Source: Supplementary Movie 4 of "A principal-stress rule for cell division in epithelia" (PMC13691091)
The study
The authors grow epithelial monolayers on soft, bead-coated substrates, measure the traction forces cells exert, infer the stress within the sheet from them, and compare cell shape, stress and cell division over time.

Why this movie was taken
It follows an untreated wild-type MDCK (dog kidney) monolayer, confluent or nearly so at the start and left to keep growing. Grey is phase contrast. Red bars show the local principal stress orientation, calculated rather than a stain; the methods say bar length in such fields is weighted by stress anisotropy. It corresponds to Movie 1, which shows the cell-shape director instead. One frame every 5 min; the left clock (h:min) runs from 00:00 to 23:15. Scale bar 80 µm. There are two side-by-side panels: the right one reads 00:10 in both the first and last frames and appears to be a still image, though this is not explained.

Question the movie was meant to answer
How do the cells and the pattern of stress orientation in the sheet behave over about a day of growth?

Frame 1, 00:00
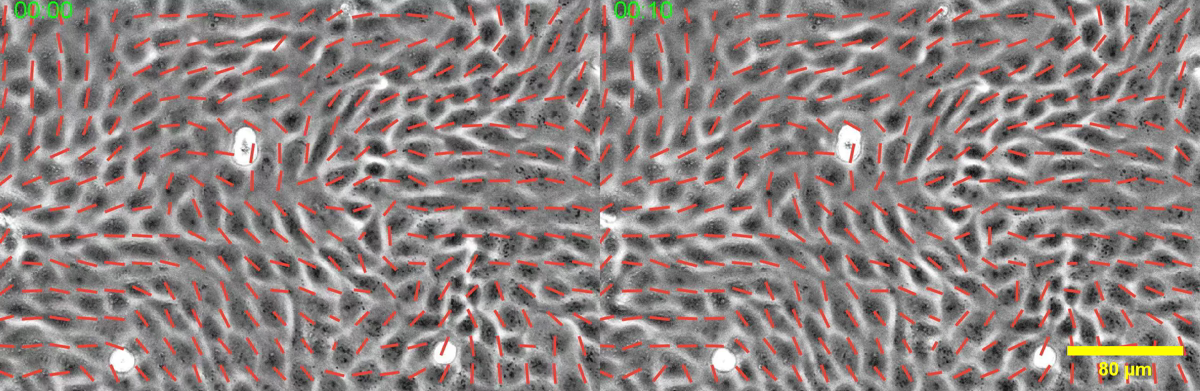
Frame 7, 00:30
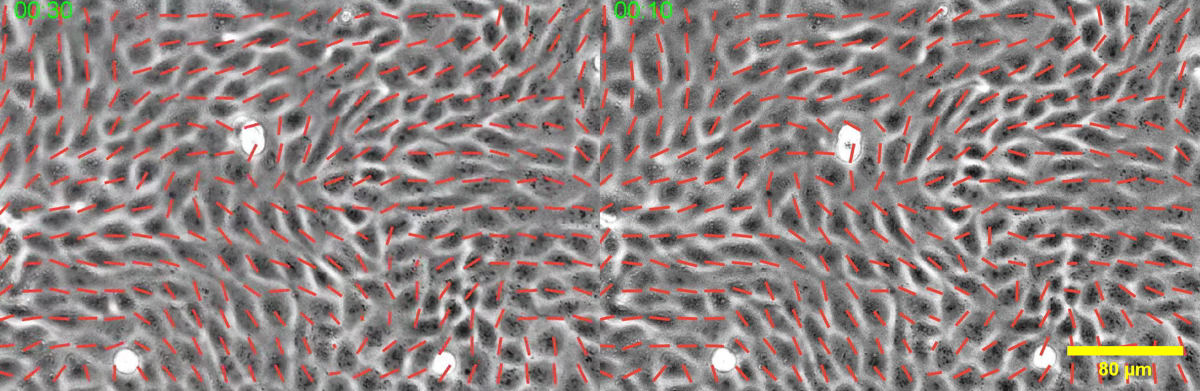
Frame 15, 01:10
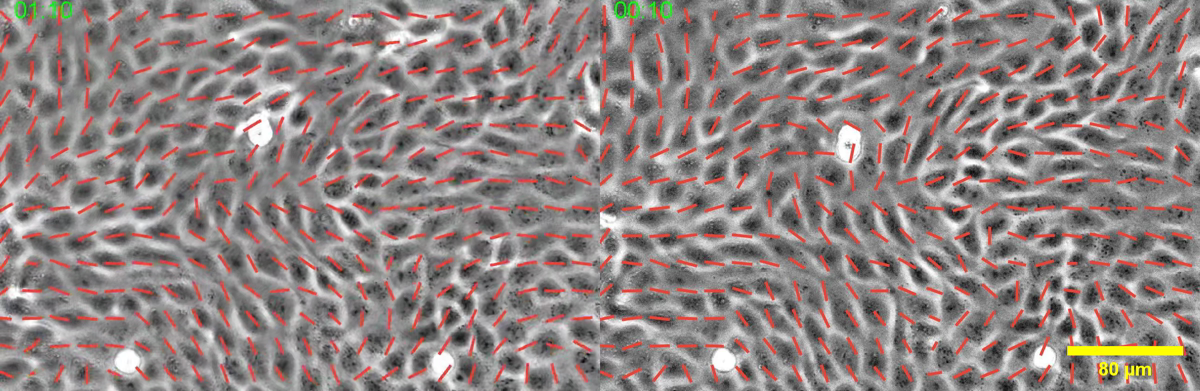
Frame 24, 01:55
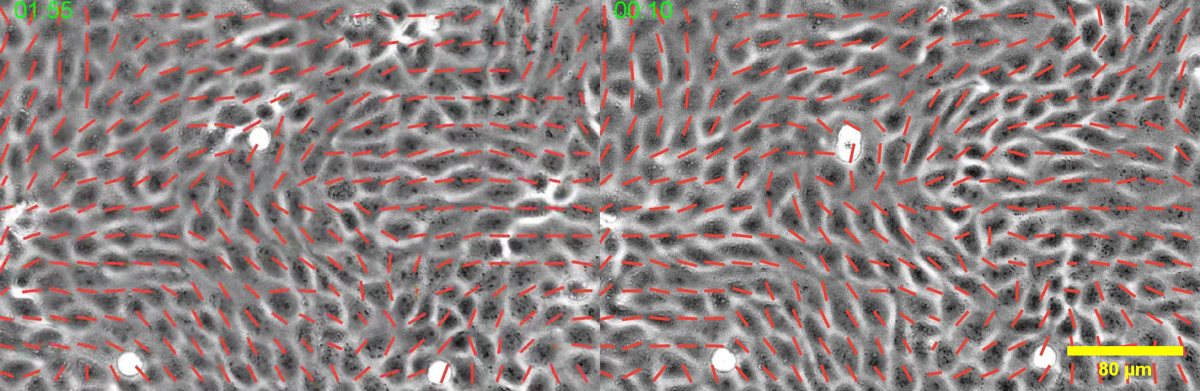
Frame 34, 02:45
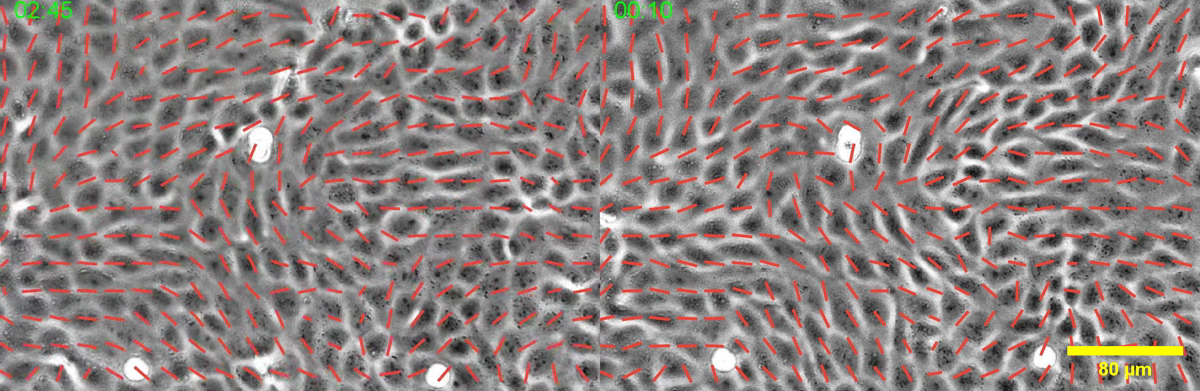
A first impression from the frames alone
Stress order outlasts cell-shape order as the sheet densifies. Cells go from elongated, locally parallel shapes to small rounded ones, yet neighbouring stress bars still agree over several cell widths at the end. The notes' measurements give stress-axis agreement at about 38 µm falling from 0.51 to 0.2–0.3, and shape-axis agreement from 0.42 to 0.06. Inference: stress coherence may rest on junctional force transmission or coordinated traction rather than on elongated cells. Smoothing in the stress inference could produce part of this.

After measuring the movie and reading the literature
Stress pattern outlasts cell alignment, as paper says
In one filmed field of crowding kidney cells, calculated stress directions stay more neighbour-aligned than cell shapes, as the paper already reports, but by the last three hours the agreement is no greater than randomised forces give once converted to stress.

As an MDCK sheet crowds, its cells change from long and locally parallel to small and round. The first reader noticed that calculated stress directions stay more orderly than cell directions. In the one field filmed, that is correct: stress agreement at 38 µm exceeds shape agreement in 7 of 7 time windows, ending at 0.26 against 0.15 (difference 0.09-0.24 at 17-23 h). It is not seen in every test: in an interior crop with the common axis removed, the two are equal in the last three hours. Bar angles are reliable, since two movies decode to the same axes at 0.995.

It is not new. The paper devotes a section to it, cites this movie, and plots both order parameters and the stress correlation over 15 movies. Two qualifications: stress order also halves here, and the paper's sharp collapse of shape order depends on weighting by shape index, since unweighted order falls only from about 0.7 to 0.55.

Why does stress stay orderly? The first reader proposed junctional transmission or coordinated traction, and named a refuting test: random tractions giving the same late agreement. The exact test cannot be run without the authors' code and raw tractions, so I ran approximations. Smoothed random tractions on a large grid give 0.63, 0.40 and 0.28 at 20, 40 and 60 µm; the sheet is within 1.5 SD in 6 of 6 windows, though that null is wide. A stricter test, phase-scrambling the sheet's own recovered tractions, is split: no excess in the last three hours (0.51 vs 0.49 at 20 µm), but an excess of about 1.5-2 SD at 3-6 h and 10-15 h, and a slight one at 0-3 h. So 1 of 4 windows matches chance and 3 lie above it. Recovered tractions lose direction within about 30 µm at all times.

My reading: force-balance integration explains much of the agreement and, at the end, perhaps all of it; coordinated traction remains possible, especially mid-movie. The cause is untested. My solver lacks forces outside the crop (axis match 0.61-0.66), and balanced dipoles would need a 20-30 µm range.

Side observations, one field each: shape seems to precede stress by 15-45 min, and the stress overlay sits about a cell apart in Movies 2 and 4 relative to the cells. Late stress-shape alignment is 0.41 in Movie 4, but only 0.27 using Movie 2's overlay, so it depends on which overlay is right. MCF10A and N/TERT1 keep late stress agreement (2 of 2), but no shape overlay was available there.

Verdict: real, already in the paper; mechanism only partly supported.

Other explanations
1. Junctional transmission or coordinated traction sustains stress order (authors, first reader). For: re-inferred stress exceeds the spectrum-matched null in 3 of 4 windows, clearly in 2; stress persists for hours and tracks shape; the paper's ellipse and ablation tests. Against: no excess in the last 3 h (1 of 4), when shape order is already lost; traction range unchanged over time. ~30% as main cause.
2. Shape order looks lower because the axis of a round cell is poorly measured. For: longer late shape bars align with stress at 0.5-0.6; the paper's unweighted q does not collapse. Against: 1-h averaging does not restore agreement. Contributor, ~40% (not exclusive).
3. Field-wide or static bias (boundary, reference image). For: stress static |Q| 0.66, first-to-last-hour agreement 0.32; interior late difference vanishes after mean removal. Against: static pattern stronger in the interior (0.44) than at edges (0.28); shape has it too (0.62); full-field difference survives mean removal. Contributor, ~25%.
4. Video or bar-reading artefact: rejected for angles by 0.995 agreement between two movies; overlay position is not reliable.

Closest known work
Nearest: PMC13691091 (source, opened), which reports the finding over 15 movies. Left over: unweighted agreement at 38 µm about halves in this movie, and a random-traction comparison I did not find there.
PMC11059169 (opened, passages): MDCK stress and shape orientation correlations, ~50 and ~100 µm; same quantities, but shape is the longer and no densification course in the passages read.
PMC3585344 (opened, passages): artefacts and accuracy of monolayer stress microscopy; no random-traction orientation null in the passages read.
PMC11077009 (opened, passages): model with short-range isotropic stress correlations; notes mechanical equilibrium gives long-range stress correlations in passive amorphous solids.
PMC10505199 (search listing only): MDCK orientational order versus density.

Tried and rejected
Frozen or duplicate left-panel frames: none. Bar decoding error: rejected (0.995). Edge-parallel boundary artefact as main cause: not favoured, static pattern stronger in interior (0.44 vs 0.28 at 22 h). Independent structure-tensor shape axis: agrees with the authors' director early (0.72) but 0.31 late; its alignment with stress falls to 0.05-0.12, which goes against late stress-shape coupling; I give it little weight because coherency is low, and the 0.05 also carries the Movie 2 overlay offset. Likewise the authors' director against Movie 2 stress is 0.27 late, against 0.48 for Movie 4, so the coupling depends on Movie 4's overlay being the right one. White traction at single-grid spacing gave an oscillating correlation (0.01, 0.37, 0.01), read as a solver artefact and set aside.

